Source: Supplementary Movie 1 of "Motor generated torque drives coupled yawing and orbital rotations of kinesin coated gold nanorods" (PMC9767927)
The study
The authors coat gold nanorods (GNRs, 40 × 68 nm) with teams of weakly processive kinesins and track the position and orientation of single rods on microtubules in a cell-free assay. Microtubules are held off the glass by 0.5 µm beads, so a rod can reach all sides.

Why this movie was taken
It is example raw data for single-headed human KIF1A (residues 1-366), at saturating ATP (2 mM). It is laser dark-field imaging: the grey signal is light scattered by the GNR, not fluorescence. A polarizing beam displacer splits the light from each rod into two spots with orthogonal polarizations, an upper and a bottom one; their relative brightness reports the rod's orientation in the image plane. Cylindrical lenses make spot shape depend on height. The microtubule is not labelled in this channel. Other spots may be present; the paper does not say what they are. Frames were taken every 10 ms, and the movie is stated to play at real speed; the file appears to contain repeated frames. Field 7.5 µm wide, 3.8 µm high; no scale bar or clock seen in the frames provided.

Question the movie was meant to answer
How do the position and the two polarization signals of a KIF1A-coated nanorod behave over time on a suspended microtubule?

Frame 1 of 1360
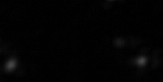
Single-headed KIF1A motors, several to a gold nanorod, form a cargo team that can walk on a microtubule held clear of the glass. Each motor is a kinesin-3 catalytic domain: it binds tubulin, hydrolyses ATP, changes shape, and lets go. With only one head it cannot step hand over hand, so sustained travel needs teammates that hold the rod while others detach. In other assays, KIF1A's lysine-rich K-loop also keeps it loosely tethered to tubulin's acidic tails. At 2 mM ATP, nucleotide supply should not limit the cycle, so pace should depend on the motors and how they share load. If their steps have a sideways bias, the rod could wind around the microtubule as it advances and turn with it. The experiment tests this by following position, height and the balance between each rod's two polarized spots.

At this first moment, scatterers sit toward both ends of the field: one bright spot at one end, and a bright spot with a fainter one above it at the other. The stretch between them is empty. I cannot yet tell which spots belong to a motor-driven rod, which form a polarization pair, or where the unlabelled microtubule runs; one frame cannot show transport or rotation.

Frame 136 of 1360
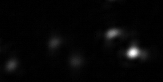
The KIF1A team appears to be carrying its rod along the microtubule while the rod's orientation changes. The right-hand scatterers now read as one rod's polarization pair: both spots shift about 0.5 µm leftward and upward while keeping the same offset. The path sways instead of running straight, first slightly back to the right, then left. The signal goes from bright in both polarizations to almost entirely upper, then mostly bottom, then bright in both again. The far-left scatterer stays fixed and steady, so neither drift nor laser fluctuation explains this.

That recurring sequence fits a rod turning as its motors wind it around the filament, probably because single heads rebind with a sideways bias. Rocking on flexible tethers could also swap the polarizations; regular repeats with continued advance would favour winding.

A second, dim pair with the same offset appears mid-field late in the interval, probably a rod diffusing in solution.

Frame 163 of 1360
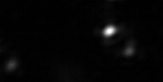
The KIF1A team keeps hauling its rod in the same direction while the rod's orientation swings again. Both spots of the pair move together about 0.15-0.2 µm further left and slightly up. Most of this comes after a near-pause at the start, as expected if single heads bind and release at random and the team advances by their net effect.

The bottom polarization dominates at first, then both dim, the upper one more. The upper signal then climbs steadily until it dominates and the bottom fades. The fixed neighbour stays steady, so the rod itself changed. Loss of both signals probably means that it tilted partly out of the image plane, although a height change could contribute. A return to the upper-dominant state while advancing modestly supports winding, but one recurrence does not exclude rocking on its tethers.

The dim second pair jumps nearly 1 µm away and vanishes, which strengthens the case for a rod diffusing freely.

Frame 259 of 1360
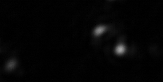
The KIF1A team advances its rod about 0.4-0.45 µm further left, mostly in the first two thirds of the interval. The rod then nearly stalls along the filament while its orientation still changes strongly. Forward travel and turning therefore need not keep a fixed ratio from moment to moment, as expected if several single heads bind and release independently.

The bottom polarization first disappears, then both become dim with the upper still ahead. Both nearly vanish before the bottom returns strongly and the upper follows. This upper, bottom, then both order repeats the first sequence, strengthening the case for winding, although rocking on the tethers remains possible.

During the dim phase the upper spot broadens and shifts sideways before recovering. The rod probably changed height or tilted out of plane, but either can distort the spots, so small sideways shifts are weak evidence of circling. The fixed neighbour stays steady.

A faint scatterer has become visible near the right edge and stays visible. It could be the upper spot of another rod, whose bottom partner would lie outside the field.

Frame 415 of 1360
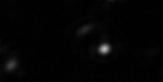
The KIF1A team leaves its near-stall and carries the rod about 0.7 µm further left, the longest advance of any interval so far, on a nearly level path. The advance comes in bouts: a fast run of almost 0.3 µm precedes a pause as the signals go dim, and progress slows again near the end. The rod never leaves the track, so enough heads evidently stay bound to hold it while others cycle.

The rod meanwhile passes again through the same orientation order. Both polarizations are bright, the upper comes to dominate, both dim, then the bottom recovers strongly as the upper begins to return. The fixed neighbour stays steady. Another recurrence in the same order, roughly every 0.5-0.7 µm of travel, favours winding around the microtubule over random rocking. Regular rocking remains possible, and one signal cycle need not equal one full turn, because a rod looks the same after half a turn.

The upper spot's late rightward shift is probably distortion rather than a backstep, since the bottom spot keeps its ground. Its diagonal stretching returns near the same phase, hinting at a repeated height or tilt.

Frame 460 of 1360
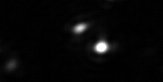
The KIF1A team slows again, carrying the rod only about 0.15 µm further left and slightly up. The rod barely moves at first, then advances in small increments while it reorients.

The reorientation is not smooth. The upper signal stays weak for about half the interval, then both polarizations brighten sharply between two sampled moments and climb more slowly afterwards. A head letting go and another rebinding could let the tethered rod settle quickly into a new pose; this is a guess, since single heads are invisible. A turn within the image plane should trade one signal for the other, so a joint rise better fits a rod tilting back toward that plane, perhaps with a height change. The fixed neighbour does not brighten.

The rod has returned to its both-bright state, completing the recurring order, as winding predicts without excluding rocking. The bottom spot now appears saturated, so its dominance cannot be measured by eye. The upper spot stays elongated even while bright, so stretching is not confined to the dim phase.

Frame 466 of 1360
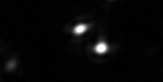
The KIF1A team holds the rod at almost the same point along the microtubule while the rod reorients. Neither polarization spot makes clear leftward progress over these few frames, so turning again continues without forward travel.

At first the upper signal rises sharply as the bottom dips, the exchange expected if the rod turns within the image plane. Both then strengthen together, which fits a further tilt toward that plane or a small height change. The fixed neighbour stays steady. The upper signal is rising out of the both-bright state, as it did in earlier cycles, but both spots are now saturated and their ratio cannot be judged by eye.

Both spots also shift together about 0.05 µm downward, across the overall direction of travel, while the neighbour stays put. The rod probably swung sideways on its tethers or took a small lateral step. A move this small could also be thermal motion, so it is weak evidence for winding.

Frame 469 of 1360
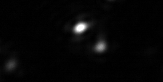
The KIF1A team makes almost no forward progress, but its rod snaps to a new orientation within about three frames. The bottom polarization falls from saturation to a moderate grey while the upper stays saturated and the fixed neighbour holds steady. The rod therefore probably turned within the image plane toward the upper polarization, although saturation hides any matching rise there and some tilt cannot be excluded. Going from both-bright to upper-dominant is the next step in the recurring order, so it adds to the case for winding. The abruptness suggests a head releasing or rebinding and letting the rod settle into a new pose, though this is a guess, and a quick thermal swing on the remaining tethers could look the same.

Both spots also shift together about 0.06 µm upward, cancelling the earlier downward move. That move now looks more like a reversible swing than a lateral step, so part of the motion is probably rocking superimposed on any steady winding.

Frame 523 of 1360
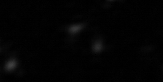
The KIF1A team holds the rod in place along the track while the snap runs to completion and swings the rod sideways; only afterwards does it carry the rod about 0.2 µm forward. Within about three frames the bottom polarization falls to a trace, the upper stays saturated, and both spots move together about 0.1 µm or more upward across the track. They return to their starting sideways position by the end. Orientation and sideways position therefore change together here, as expected if the rod swings around the side of the microtubule, although a rod pivoting on loose tethers could do the same.

The upper signal then fades until both are dim, the upper only slightly ahead. Because the fixed neighbour stays steady, the rod itself has probably tilted out of the image plane, perhaps with a height change. This both-bright, upper-dominant, both-dim order matches earlier cycles and adds to the case for winding, although a regular rocking motion could still repeat it.

The upper spot jumps left midway, while the bottom spot goes left early and partly returns. That disagreement is probably spot distortion, so neither can be read as a motor step or backstep.

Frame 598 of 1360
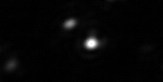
The KIF1A team keeps the rod moving slowly, about 0.25 µm further left, while the rod leaves its dim pose. The bottom polarization recovers first as the upper dips slightly. The upper then follows, and after a brief plateau both strengthen until the bottom saturates. Because the fixed neighbour, if anything, dims a little, the rod itself is probably tilting back toward the image plane, perhaps with a height change.

The dim, bottom-first, upper-follows order has returned, favouring winding over random rocking. The bottom overtakes the upper about 0.6 µm of travel after it last did so, in line with the earlier 0.5-0.7 µm spacing. In other work, protofilaments run straight or twist once in 6-8 µm (PMC7876049), so following one would not turn the rod this often. Teams of single-headed KIF1A wind membrane tubes around microtubules with a mean pitch of 1.4 µm (PMC4557341), so sideways rebinding probably contributes here.

The upper spot's early upward jump is not shared by the bottom, so it is probably distortion. Late on, both spots shift upward together by roughly 0.08 µm, which fits a sideways step or another reversible swing.

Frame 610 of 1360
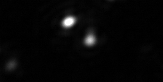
The KIF1A team swings its rod sideways across the track after a small advance, as the rod turns from bottom-dominant to upper-dominant. Both spots first move about 0.06 µm left. Leftward travel then stops and they shift upward together, by roughly 0.1 µm. The bottom spot's growing upward tail may exaggerate its share.

Both polarizations dip slightly, then brighten together, as expected from a small change in tilt or height. Next the bottom falls to a moderate grey as the upper saturates. That exchange fits a turn within the image plane, and the fixed neighbour stays steady. The both-bright state has again led to upper dominance, as in earlier cycles.

An upward shift also came with the previous cycle's snap at this stage, so sideways position and orientation may be coupled, as winding predicts. This shift extends the last one instead of reversing it, making a lateral step by rebinding heads more plausible. Rocking or sideways bending of the suspended microtubule could still contribute.

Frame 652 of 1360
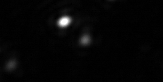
The KIF1A team carries the rod steadily, about 0.2 µm further left, while the rod wavers in orientation before committing to its upper-dominant pose. The bottom polarization first fades, then recovers to a bright plateau while the upper signal stays strong, peaking slightly lower. In the last sampled step the bottom drops sharply as the upper brightens, an exchange that fits a turn within the image plane. The partial reversal shows that orientation does not progress in one direction at every moment. Rocking on the tethers probably overlies any net winding.

Both spots also swing together across the track: down, partly up, down again, then up by roughly 0.13 µm to their starting sideways position, while the neighbour stays fixed. The last upward shift was therefore at least partly reversible, so I was too ready to favour a lateral step. These swings do not consistently track the bottom signal, weakening the proposed link between sideways position and orientation, although the final upward move again accompanies upper dominance.

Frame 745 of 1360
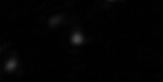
The KIF1A team carries the rod about 0.35-0.4 µm further left while the rod completes the swing from upper-dominant to bottom-dominant. The bottom polarization nearly vanishes while the upper is still bright, as expected when the rod lies along the upper polarization axis. The upper then fades as the bottom faintly returns, both go dim, and the bottom recovers alone. The fixed neighbour stays steady, so the rod probably tilts out of plane, perhaps with a height change.

The same order has come round again, favouring winding. This recovery, however, follows roughly 0.8 µm of travel, against about 0.6 µm last time, so any winding has an uneven pitch. Sideways rebinding by independently cycling heads, with rocking on top, would explain that better than a fixed helical track.

The upper spot's late jump back is not shared by the bottom and is probably distortion. Both spots dip about 0.1 µm across the track, then rise again, another reversible swing.

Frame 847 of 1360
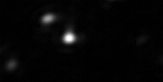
The KIF1A team carries the rod about 0.35 µm further left in two short bouts, while the rod leaves its dim pose and returns to both-bright. Both spots advance together by roughly 0.17 µm early, nearly pause, then advance by a similar amount late, as expected if load passes between independently cycling heads.

The bottom polarization recovers first and ends saturated; the upper wavers, then follows. The largest jump in the bottom signal falls within the near-pause, so the rod again reorients without much forward travel. Because the fixed neighbour does not brighten, the joint rise probably reflects tilting back toward the image plane, with height possibly contributing.

This recurring order again favours winding. But bottom saturation returns after about 1 µm, against roughly 0.4-0.5 µm last time, so any pitch is very uneven. A late dip of about 0.1 µm and its reversal suggest rocking too.

Near the right edge, the faint scatterer seen since early in the run brightens after a dim spell, and its bottom partner now shows at the field edge with the same offset. Its upper spot has crept more than 0.4 µm left since it was first seen, so it is probably a second motor-driven rod that travels more slowly.

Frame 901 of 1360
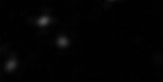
The KIF1A team carries the rod about 0.2-0.3 µm further left while the rod passes from both-bright through upper-dominant to dim. The bottom polarization first falls from saturation as the upper saturates, as expected for a turn within the image plane. This usual order again favours winding.

The course is not one-way, however. Both signals collapse to similar dim levels, the upper rebounds strongly while the bottom stays weak, and then the upper fades again. The fixed neighbour stays steady, so the rod probably tipped briefly out of plane, perhaps with a height change, and swung back. A lost head contact that was soon remade could allow this, though thermal rocking would look the same. As the upper rebounds, both spots shift upward by roughly 0.1 µm, then drop again to end about 0.15 µm lower overall, so sideways swinging accompanies the reorientation.

The second rod fades almost to nothing yet keeps creeping left, by roughly 0.1-0.2 µm, so it has probably tilted or changed height while staying on its track.

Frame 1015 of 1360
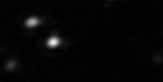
The KIF1A team carries the rod about 0.4-0.5 µm further left while the rod leaves its dim pose and returns to both-bright. Almost all of the shared advance comes while the rod is still dim; once the signals brighten strongly, progress nearly stops. Turning and travel again run at different rates, as expected from independently cycling heads.

The upper polarization falls, flickers back weakly and nearly vanishes as the bottom recovers alone; the upper then follows. The fixed neighbour does not brighten, so the rod itself probably tilts back toward the image plane, with height possibly contributing. This familiar order, about 0.6-0.8 µm after the last both-bright state, favours winding with an uneven pitch, though rocking remains possible. The upper spot's early leftward jump is not shared by the bottom and is probably distortion.

The second rod brightens again but hardly moves, so its motors have probably paused while its orientation or height changes. Turning and forward travel seem loosely coupled on that rod too.

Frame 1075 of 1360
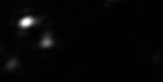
The KIF1A team carries the rod about 0.3 µm further left in small, uneven increments, while the rod turns from bottom-dominant to strongly upper-dominant. The bottom polarization first saturates, then weakens as the upper strengthens. The exchange briefly reverses before the bottom drops sharply and the upper saturates. Because one signal rises as the other falls, the rod probably turns mainly within the image plane, although saturation hides the exact balance.

The both-bright state has again led to upper dominance, which favours winding. The reversal, like the wavering before an earlier upper-dominant pose, suggests that the rod rocks between poses before settling. A head releasing or rebinding could explain the final swing, but so could thermal rocking.

The two spots show no shared upward shift this time, and the bottom spot's small rise and fall is probably distortion. Upper dominance therefore need not come with an upward shift in every cycle. The second rod dims again as it resumes a slow leftward creep of less than 0.1 µm, again fitting a rod whose orientation or height varies as it is carried.

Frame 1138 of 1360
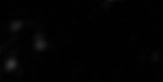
The KIF1A team carries the rod about 0.3-0.45 µm further left while the rod leaves its upper-dominant pose and goes dim. Advance continues as the upper polarization fades steadily from saturation. The bottom signal reaches its minimum while the upper is still moderately bright, as expected when the rod lies near the upper polarization axis. The bottom then recovers slightly, and by the end both are faint with the bottom about level or ahead. The fixed neighbour does not dim, so the rod itself probably tilts out of the image plane, with height possibly contributing.

The familiar order again favours winding, although rocking could still repeat it. This dim state comes roughly 1 µm after the one that preceded the last both-bright state, so the pitch remains uneven.

Midway, both spots move about 0.13 µm left and 0.1 µm or more downward together. The downward displacement largely persists, fitting a lateral step during rebinding, but earlier swings reversed later. Afterward the upper spot travels further than the bottom, a disagreement that is probably distortion.

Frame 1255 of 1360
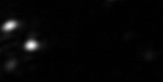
The KIF1A team carries the rod about 0.3-0.4 µm further left while the rod leaves its dim pose and returns to both-bright. Most travel comes in the first half, while the rod is still fairly dim. The rod then nearly pauses as the bottom polarization jumps, and both spots edge forward by about 0.07 µm as the upper catches up. Turning again outpaces travel.

This time the order is interrupted. The upper polarization first flares about fourfold for some 15 frames while the bottom stays dim, then falls back as the bottom takes over and the usual bottom-first recovery follows. The rod apparently swung back toward its previous upper-dominant pose before going on, as thermal rocking or a lost and remade head contact would allow. The fixed neighbour does not brighten, so the rod itself moved. The both-bright state recurs after about 1 µm, so any winding remains uneven.

The second rod creeps about 0.3 µm left, both spots together, while the neighbour stays put. Its shared direction with the first rod fits plus-end-directed KIF1A on the same or a parallel microtubule.

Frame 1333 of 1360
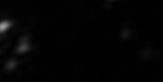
The KIF1A team carries the rod about 0.3-0.35 µm further left, in fairly even increments, while the rod turns from both-bright to upper-dominant. Both polarizations first strengthen, dip together and recover to saturation, as if the rod briefly tilted or changed height. The bottom then collapses to a faint, upward-tailed spot while the upper stays much brighter, though it too drops, then wavers. The fixed neighbour stays steady, so the rod probably turned within the image plane and tilted as well. The upper spot now runs off the field edge, so its brightness and position are less reliable.

Upper dominance returns after roughly 1 µm, again favouring winding without excluding rocking. The bottom spot's downward shift of about 0.1 µm is barely shared by the upper and is probably distortion.

The second pair also creeps about 0.1 µm left as its bottom signal fades and its upper strengthens. That strengthens the case for a second motor-driven rod, which reorients as it advances.

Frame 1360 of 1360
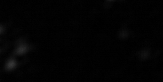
The KIF1A team nearly stalls, with the better-seen bottom spot moving only about 0.05 µm left, while the rod leaves its upper-dominant pose and goes dim. The upper polarization fades steadily as the bottom first dips, then recovers modestly and takes the lead, as expected if the rod turns within the image plane. The bottom then fades too. Because the fixed neighbour stays steady, the rod probably also tilts out of plane, with height possibly contributing. The upper spot is now cut by the field edge, so its larger leftward and downward shift is not reliable evidence of movement.

This dim state follows the last by roughly 0.7-0.8 µm of travel. Across the movie, the recurring order during net advance favours winding with an uneven pitch and rocking on top. Signal cycles alone, however, cannot show that the rod circled the microtubule, or in which direction.

The second pair creeps about 0.1 µm further left, both spots together, again fitting a second motor-driven rod.

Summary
Single-headed KIF1A cannot walk hand over hand, so several motors share the rod: some hold tubulin while others detach, hydrolyse ATP and rebind. This team kept its rod on the track for the whole movie and carried it about 5.5 µm in one direction, without a clear long backstep. If every file frame were a separate 10 ms exposure, this would take 13.6 s (about 0.4 µm/s), but repeated frames make that timing uncertain.

Advance was uneven, with short near-stalls, for example around frames 106-145, 220-259, 394-424, 460-481 and 982-1015. Meanwhile the rod's orientation cycled: both polarizations bright, upper dominant, both dim, bottom recovering, both bright again. Later recoveries led to both-bright states around frames 460, 598, 847, 1015 and 1255. A fixed neighbour showed no matching swings, so the rod itself was reorienting. A second, fainter rod was visible at the edge from about frame 205 and crept in the same direction, about 1.3 µm by the end.

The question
The movie answers this clearly for the raw signals. The KIF1A-coated rod moves persistently but unevenly, while its two polarization signals pass through the same order about eight times, once per 0.7 µm on average (about 0.5-1 µm). Bright states at 460 and 1015, upper dominance at 610 and dimness at 1360 show the main poses.

It answers only partly what motion causes the signals. Simple back-and-forth rocking would retrace its states, so a net one-way order of eight cycles favours winding. On average the rod also sits slightly to one side of its path when the upper signal dominates, a weak link that fits circling but that spot distortion could exaggerate. In other work, teams of single-headed KIF1A wind membrane tubes left-handedly around microtubules with a variable pitch (PMC4557341). Circling and handedness are not shown here: saturation, spot distortion and uncalibrated height prevent it, and one signal cycle need not be one full turn.

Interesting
1. The rod turns while nearly stalled (220-259; 460-481), including a snap at 466-472 with a sideways swing of about 0.1 µm. Heads may rebind sideways without net advance, or a lost tether may let the rod swing. I am confident of the decoupling, not its cause. Lower ATP or varied motor density, with unsaturated recording, could test it.

2. Orientation sometimes reverses briefly (631, 883, 1057, 1171). Thermal rocking probably overlies a net bias; teams of monomeric kinesin-6 also reverse during left-handed winding (PMC7876049). Confidence is moderate. Rods held in AMP-PNP, which locks kinesin on the track, would measure rocking alone; shorter or stiffer linkers should reduce it.

3. The second rod moves about 0.6 µm between 1015 and 1360, while the first moves about 1.4 µm. At the same ATP, this could reflect fewer engaged motors, a different attachment or a parallel microtubule. I am fairly sure of the difference, unsure of the cause. Imaging labelled microtubules and counting fluorescent motors per rod would test it.

